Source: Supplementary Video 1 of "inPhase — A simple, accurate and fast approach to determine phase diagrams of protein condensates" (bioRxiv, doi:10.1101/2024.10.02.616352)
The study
The authors enclose purified protein solutions in water-in-oil emulsion droplets, which act as closed containers of known volume. They measure the volume of the condensed, protein-rich phase while varying protein concentration, salt and temperature. The proteins are FUS and PGL-3; no cells are present in this experiment.

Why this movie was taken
It is one of four temperature-shift experiments on FUS::GFP, each at a different salt and protein concentration. This one is 2.4 µM FUS::GFP (all protein labelled) in 100 mM KCl, pH 7.4. The stage is cooled from about 35 °C to about 10 °C and then warmed again. The single panel shows one emulsion droplet (the large disc) as a maximum projection of a spinning-disc confocal stack (1 µm z-steps, 40x air objective). The signal is GFP fluorescence in false colour, reporting FUS. Stacks were taken every 10 s. Time (mm:ss) is printed top left, from 00:00 to 04:00, and temperature top right. Scale bar 5 µm according to the supplement.

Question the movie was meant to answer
How does the distribution of FUS::GFP inside the droplet respond to changing temperature, and is any response reversible?

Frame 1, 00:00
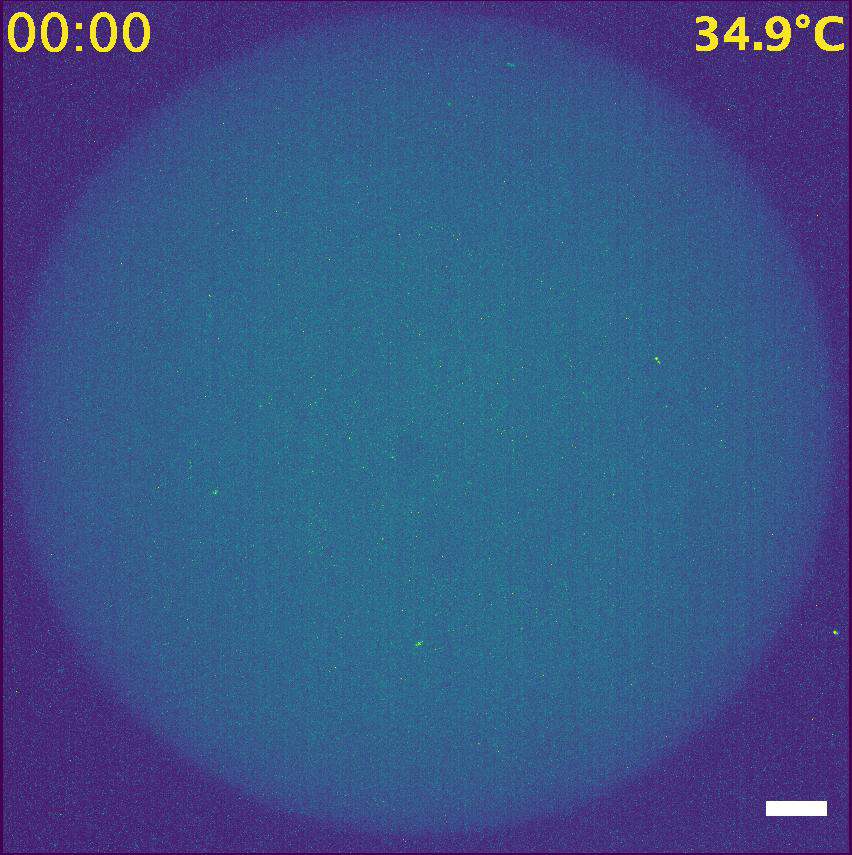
FUS is an RNA-binding protein whose tyrosine-rich, prion-like domain and arginine-rich regions make many weak, short-lived contacts with other FUS molecules. Above a saturation concentration these contacts outweigh the entropy of mixing, and the protein separates into a dense liquid phase and a dilute one. In other work on FUS, cooling lowers that threshold (upper critical solution temperature behaviour), while moderate salt raises it by screening charge-based attractions. Here 2.4 µM FUS::GFP in 100 mM KCl is sealed by oil in a droplet about 65–70 µm across, so total protein is fixed and any condensate must draw on the surrounding pool. Cooling and rewarming will test whether this composition crosses the phase boundary, and whether it can return.

At 34.9 °C FUS is essentially dissolved in one phase: GFP signal fills the droplet almost evenly, with no round, protein-rich bodies. The gentle dimming toward the rim probably reflects the thinner edge of a sphere, not FUS depletion. The fine speckle is mostly noise picked out by the maximum projection. A few brighter specks could be small FUS clusters or debris, and at least one lies at or beyond the droplet's edge. Probably, then, the saturation concentration at this temperature exceeds 2.4 µM.

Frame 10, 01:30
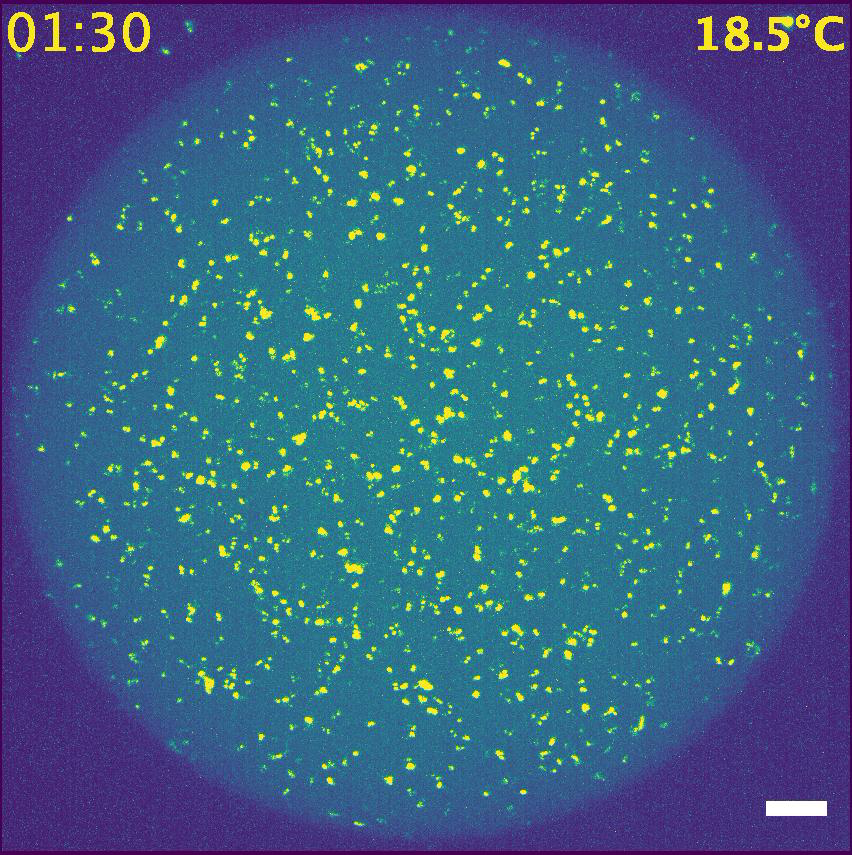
FUS has crossed its phase boundary: cooling to 18.5 °C has made FUS–FUS contacts strong enough to outweigh mixing entropy, so the solution is separating into hundreds of protein-rich condensates. The protein stays almost uniform down to about 33 °C, a few extra specks appear by 28.7 °C, some tens of small bodies by 25.6 °C, well over a hundred by 22.2 °C, and far more and brighter ones 10 s later. Visible onset therefore lies roughly between 29 and 22 °C; the true boundary may be slightly warmer, since nuclei need time to grow.

Condensates appear throughout the droplet rather than only at its rim, consistent with nucleation in bulk solution. One speck present at 35 °C persists and becomes several times brighter, so it may be a FUS cluster acting as a seed. Growth probably combines FUS diffusing in from the dilute phase with collisions. Clumped outlines may be touching neighbours or drift during the z-stack, so they do not show solid aggregation.

The dissolved FUS has meanwhile become about 20% brighter, not dimmer. The sealed droplet gained no protein, so GFP itself probably emits more in the cold; the study's 300 mM KCl droplet brightens in the same way while still one phase at 19 °C. This gain would mask a small depletion, though its levelling off over the last 10 s fits the first transfer of FUS into condensates.

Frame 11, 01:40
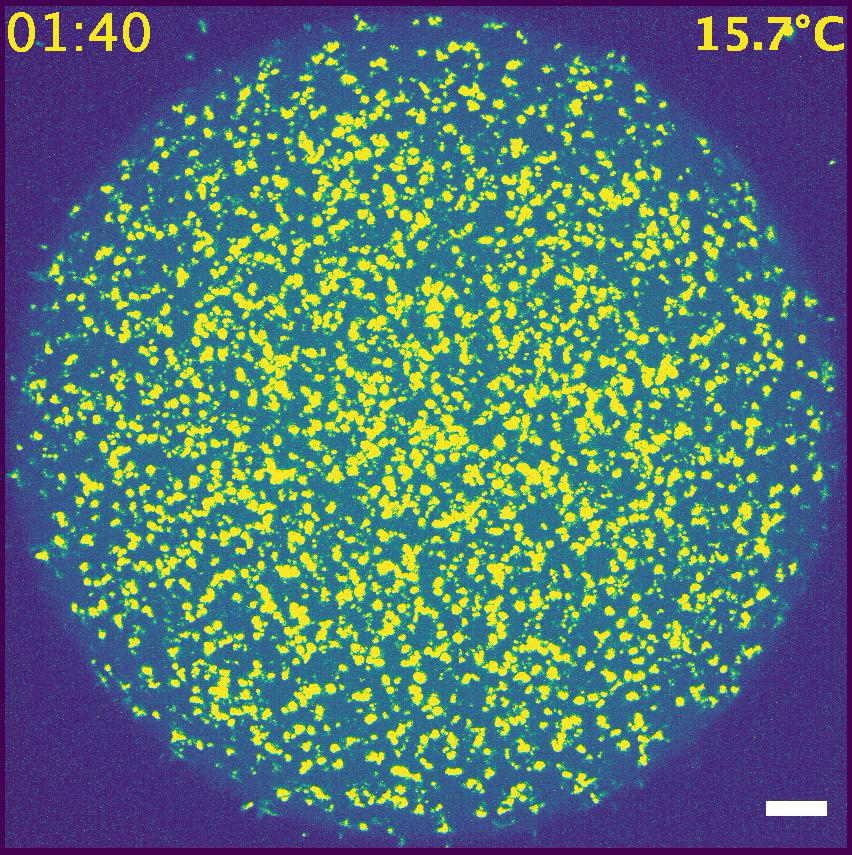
Cooling another 2.8 °C has driven FUS deeper into the two-phase region, so much more protein has moved into condensates within 10 s. Bodies are now far more numerous throughout the droplet, and many are larger. The rise in number means that newly visible condensates outpace losses by fusion. Some are probably new nuclei, while others were already present but too small or dim to detect.

The FUS between condensates now looks slightly dimmer, in the centre and toward the rim: the first hint that the sealed dilute pool is being drawn down, as conservation of protein requires. Condensates lie only a few micrometres apart, a distance free FUS should diffuse in well under a second, so falling temperature, rather than long-range transport, probably paces the transfer.

Projection stacks condensates from different depths and signal saturation enlarges them, so the crowded, lobed shapes neither measure dense-phase volume nor show whether neighbours are fusing.

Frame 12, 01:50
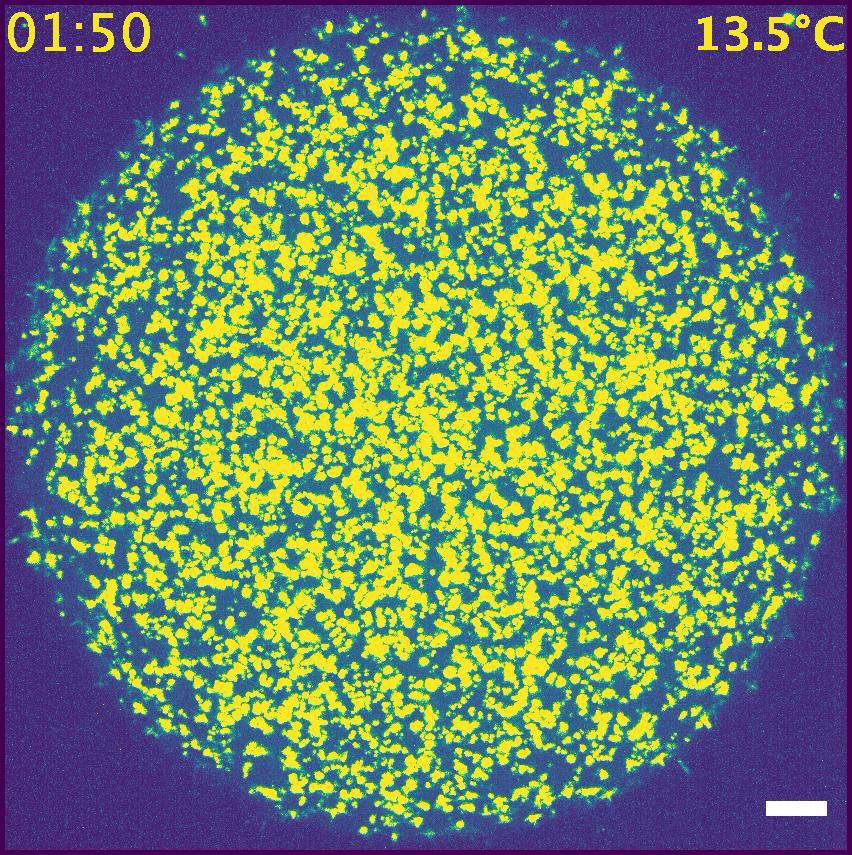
Cooling to 13.5 °C lowers the FUS saturation concentration further, so the sealed dilute phase is still supersaturated and keeps feeding protein into condensates. They now crowd almost the whole droplet, including its rim. The gaps between them are dimmer than 10 s ago, strengthening the earlier hint that the dilute pool is being depleted.

FUS gains show more as additional bodies than as larger ones: many separate condensates still look about 1 µm across, with smaller ones between them. Fresh nucleation is probably continuing as cooling renews supersaturation, though growth of previously undetectable condensates would look the same.

Their apparent coverage far exceeds the protein available. With millimolar dense-phase concentrations, as reported for FUS elsewhere, 2.4 µM could fill only about 0.1% of the droplet volume. Most condensates are therefore probably sub-micrometre, enlarged by blur and saturation, and many connected chains are probably overlaps in depth rather than a network.

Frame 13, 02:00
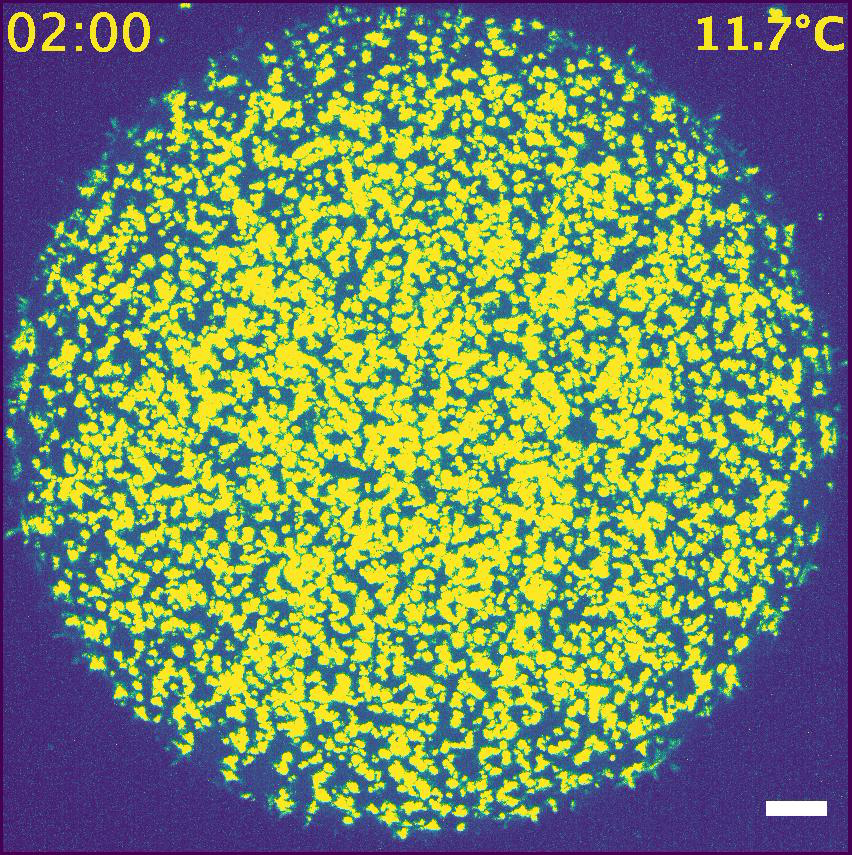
FUS is still moving into condensates, though more slowly, as cooling slows to 1.8 °C over 10 s and the dilute pool runs down. Condensates now cover nearly 60% of the projected droplet, up from about half, many bodies look broader, and the gaps between them have become narrower and dimmer. Because GFP appears to emit more in the cold, that dimming understates how much FUS has left the dilute phase.

Fusion of a fixed amount of dense phase would be expected to widen the gaps, so continued uptake, rather than coarsening, best explains the broader bodies and the loss of tiny specks between them. Some merging is still plausible: with about a thousand to a few thousand sub-micrometre bodies, a given condensate should meet another by Brownian motion in roughly ten to tens of seconds. The arrangement has changed too much to match individuals between stacks, which fits freely moving bodies rather than a fixed network, though flow or droplet drift could contribute. No single fusion can be followed, and many lobed clumps may still be overlaps in depth.

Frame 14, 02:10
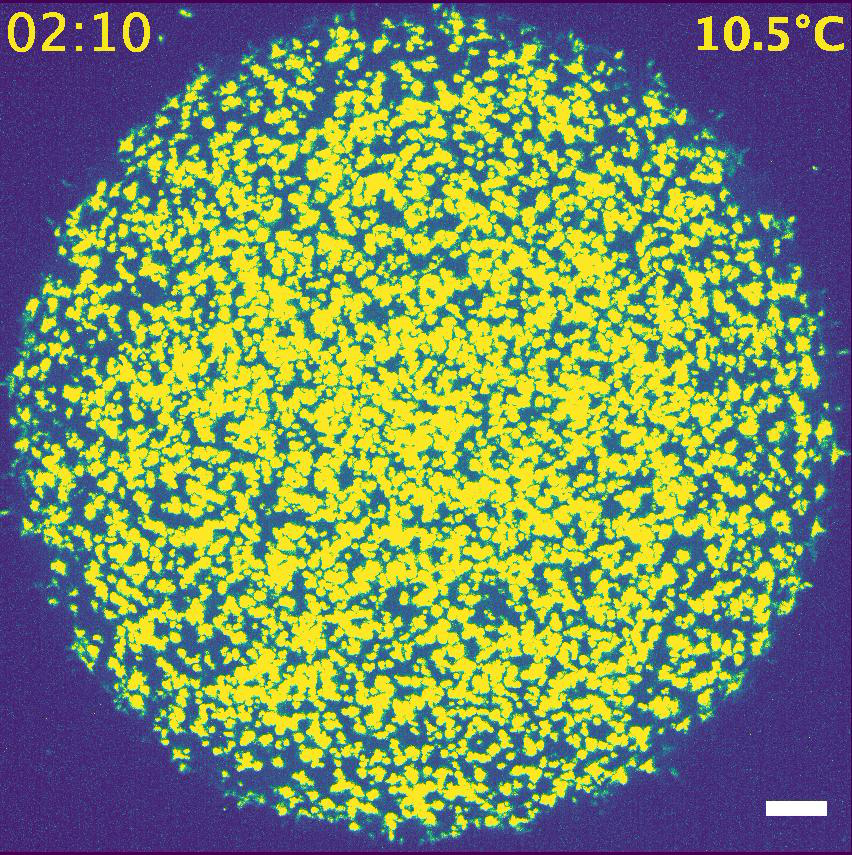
FUS is now close to its cold-end balance between phases: a further 1.2 °C of cooling shifts only a little more protein into condensates. They cover only slightly more of the droplet than 10 s ago, and the FUS signal in the gaps is about as dim, so any further depletion is close to the limit of what can be read here.

Individual condensates again cannot be matched across 10 s, so they remain mobile. Some look slightly broader, and in places the gaps are wider, but across the droplet the gaps have not opened and tiny bodies persist, so coarsening is not evident. With encounters expected only every ten to tens of seconds, one interval is a weak test. Charge repulsion could also make some encounters unproductive, cold-stiffened condensates could merge slowly, or newly detectable bodies could replace those lost. Reversibility remains untested until rewarming.

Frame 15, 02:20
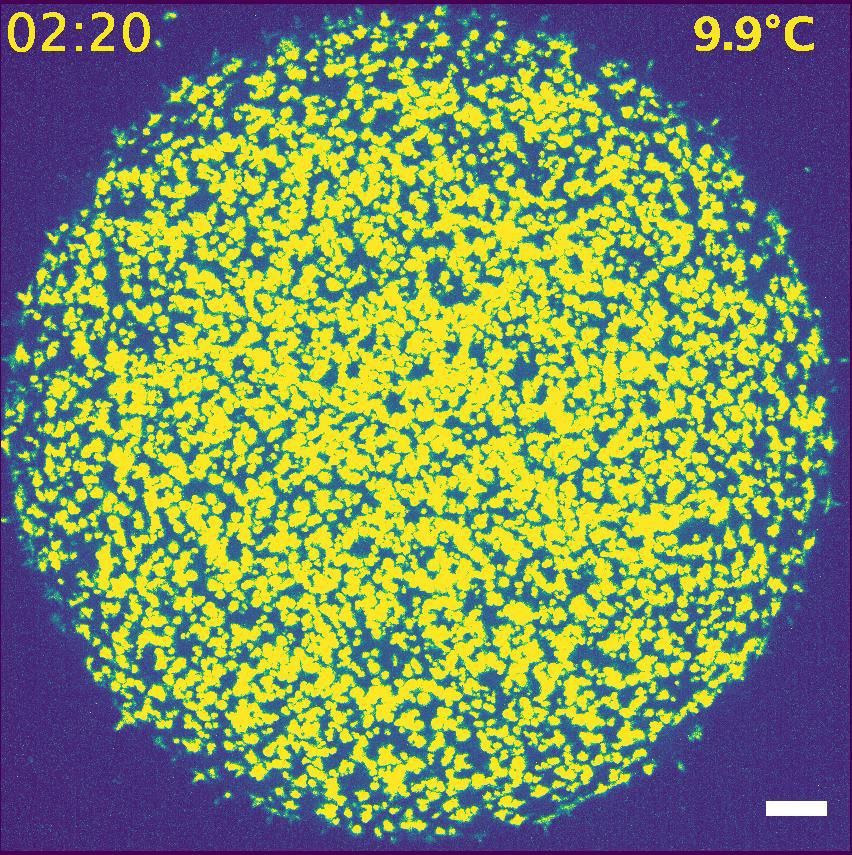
The FUS mixture stays near its cold-end balance: another 0.6 °C of cooling, to 9.9 °C, moves too little protein to see. Condensates still crowd the whole droplet with a similar range of sizes, and the dilute FUS between them looks no dimmer.

The condensates are still moving, since gaps and clusters in the droplet's interior have been replaced by different ones within 10 s. Such reshuffling without obvious growth argues against a rigid gel spanning the droplet, but it does not show whether each body is liquid inside.

A second interval without a clear fall in number makes rapid coarsening still less likely. Overlap in the projection could also hide a moderate loss. A faint line of FUS along part of the rim may be condensates touching the oil interface, but it could be drift during the stack.

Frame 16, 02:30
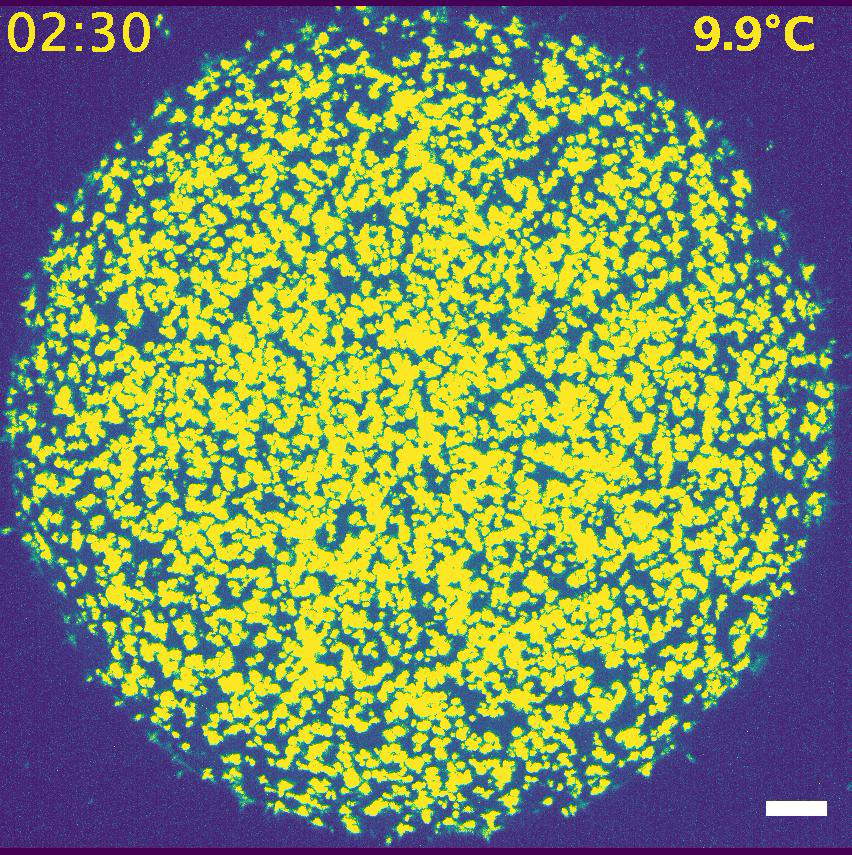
FUS is held at 9.9 °C for this interval, so the push from falling temperature has paused and the two phases are probably close to balance. Condensates still crowd the droplet, and the dilute FUS between them looks no dimmer, which indicates little further net transfer of protein.

With cooling stopped, fresh nucleation should no longer replace bodies lost by fusion, yet no clear fall in number or growth in size is visible. Coarsening therefore looks slow on a 10 s scale, although overlap in depth could hide some mergers. Exchange of FUS from small to large condensates is probably slower still, because so little protein remains dissolved.

The bodies keep moving: gaps and clusters in the interior have again been replaced by different ones. The faint FUS line I noted at the rim has not persisted in place, and a similar one now lies along another stretch, so stable wetting of the oil interface is less likely. Reversibility is still untested.

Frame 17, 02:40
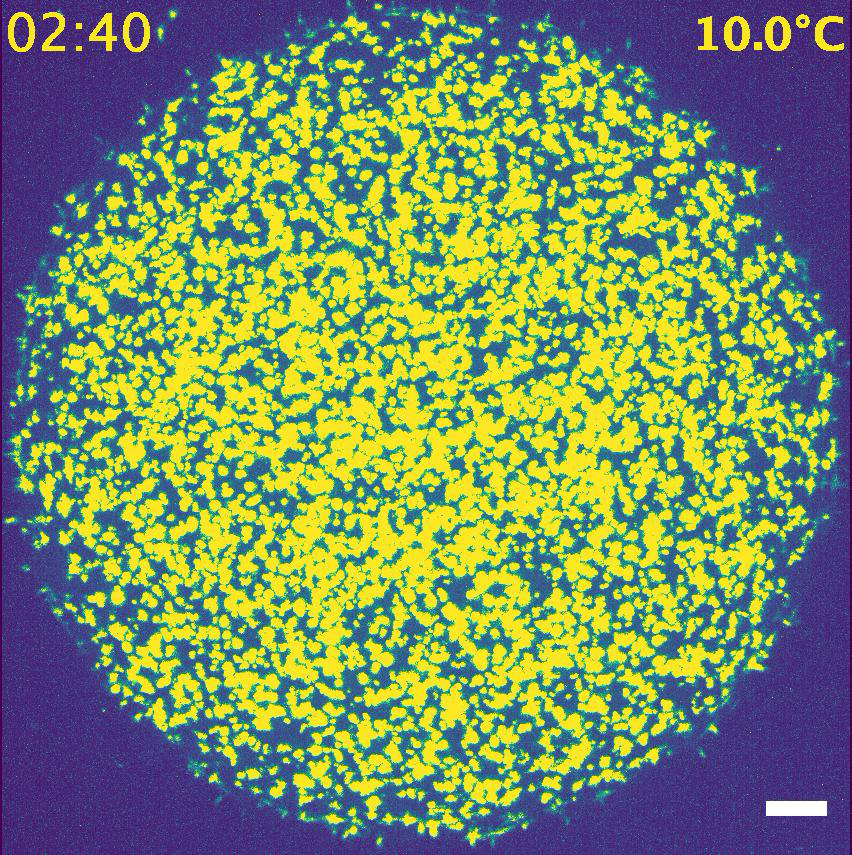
The FUS phases remain near balance at the cold end: a rise of 0.1 °C, to 10.0 °C, is too small to dissolve a detectable amount of protein. It may be the first sign of rewarming or only jitter in the stage temperature. Condensates still crowd the droplet with a similar range of sizes, and the dilute FUS between them is neither clearly brighter nor dimmer.

Gaps and clusters in the interior have again been replaced. Brownian motion alone could explain this: a body about 1 µm across in cold, water-like buffer should wander roughly 3–4 µm sideways in 10 s, at least the apparent spacing between neighbours. Flow is therefore not required, though it is not excluded. Despite this mixing, there is still no clear fall in number, so many encounters may not end in prompt fusion, although overlap in depth could conceal losses. This steady state is the baseline for judging dissolution.

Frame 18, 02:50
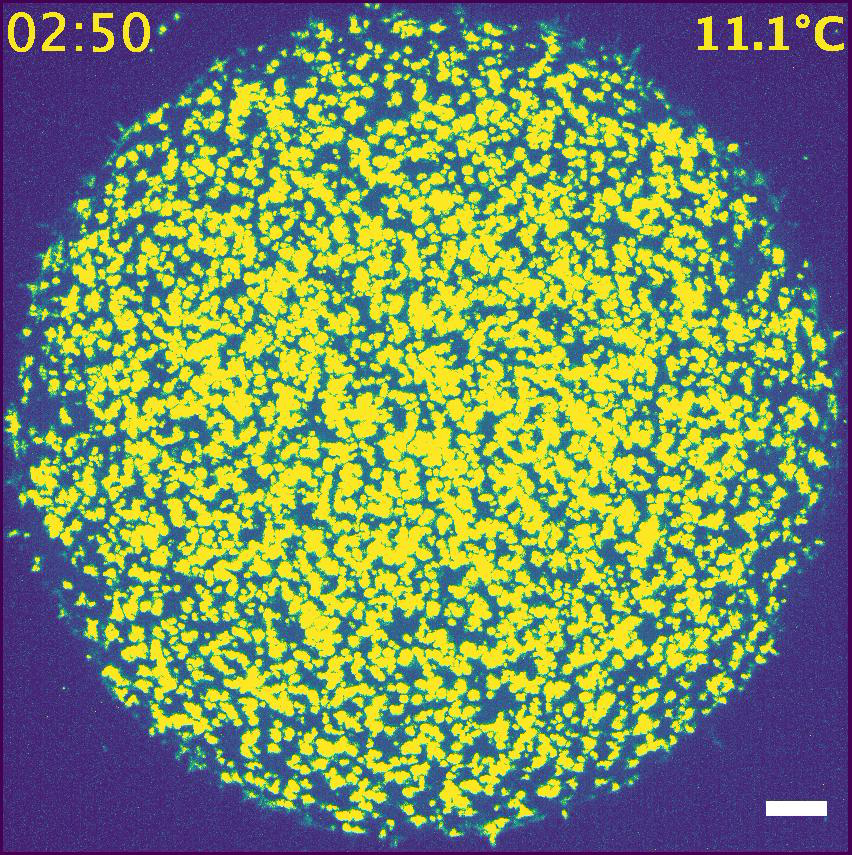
The FUS mixture has begun its return leg: the rise to 11.1 °C confirms that warming is under way, so last interval's 0.1 °C was probably its start. Warming should raise the saturation concentration and draw some FUS back out of the condensates, and any net loss is only just visible. Condensates still crowd the droplet out to its rim with a similar range of sizes, but they cover a few percent less of it than 10 s ago, a larger change than in either of the two preceding intervals. The dilute FUS between them is not clearly brighter.

Such a small response does not imply irreversibility. On cooling, this same temperature range also produced little change, and signal saturation would hide a small loss from each body. With condensates so closely spaced, diffusion should refill the dilute pool within about a second, so the required transfer is probably just small, unless FUS leaves the dense phase slowly.

Gaps and clusters have rearranged again, so condensates remain mobile. A stronger test of reversibility needs a return through the high teens and twenties, where they appeared.

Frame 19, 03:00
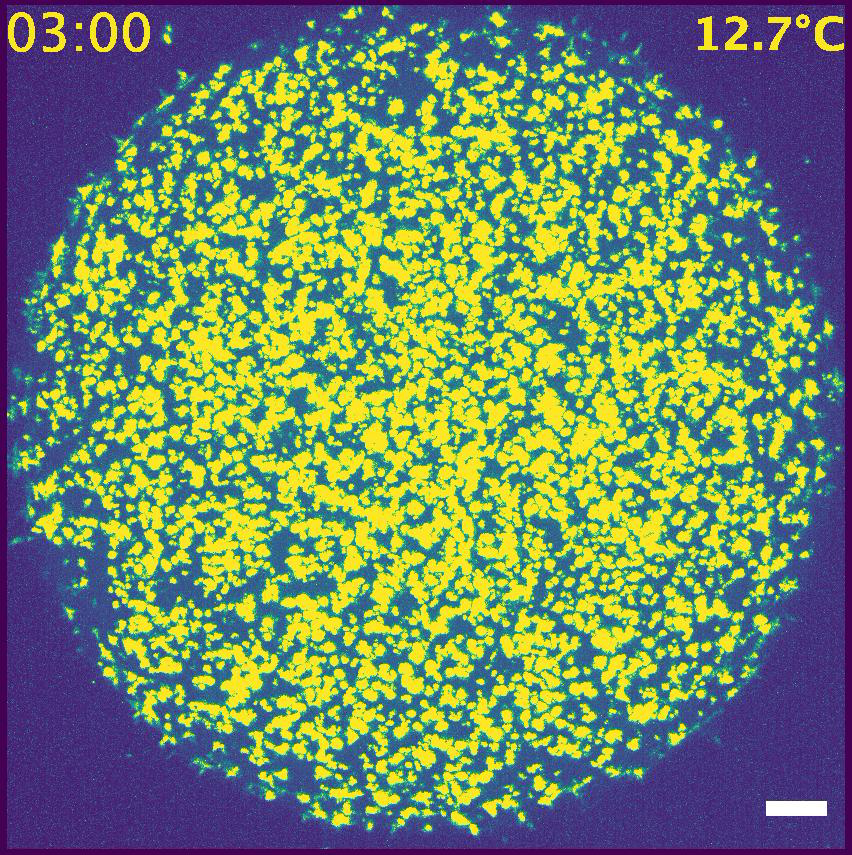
FUS is now leaving the condensates in a detectable amount: warming to 12.7 °C has raised its saturation concentration, so the dense phase has begun to give protein back. Condensates cover about 55% of the projected droplet, down from about 60%, and the loss shows near the rim as well as in the interior. Gaps are wider in parts of the interior, although other parts remain densely packed. Rearrangement could open gaps locally but should not reduce the total, and condensates have not enlarged as fusion would require. The dilute FUS is still not clearly brighter, partly because GFP probably emits less as it warms. On cooling, coverage near this temperature was similar, so there is no sign of hysteresis yet.

Mobility continues, as the pattern has been replaced again. Many bodies look like short, lobed chains, some lying side by side in the same direction. Probably a moving condensate is caught at slightly different places in successive optical slices, so one body can appear as several. That makes the number I used for collision times, and the case for unproductive encounters, less secure. Shared directions hint at local flow, but do not establish it.

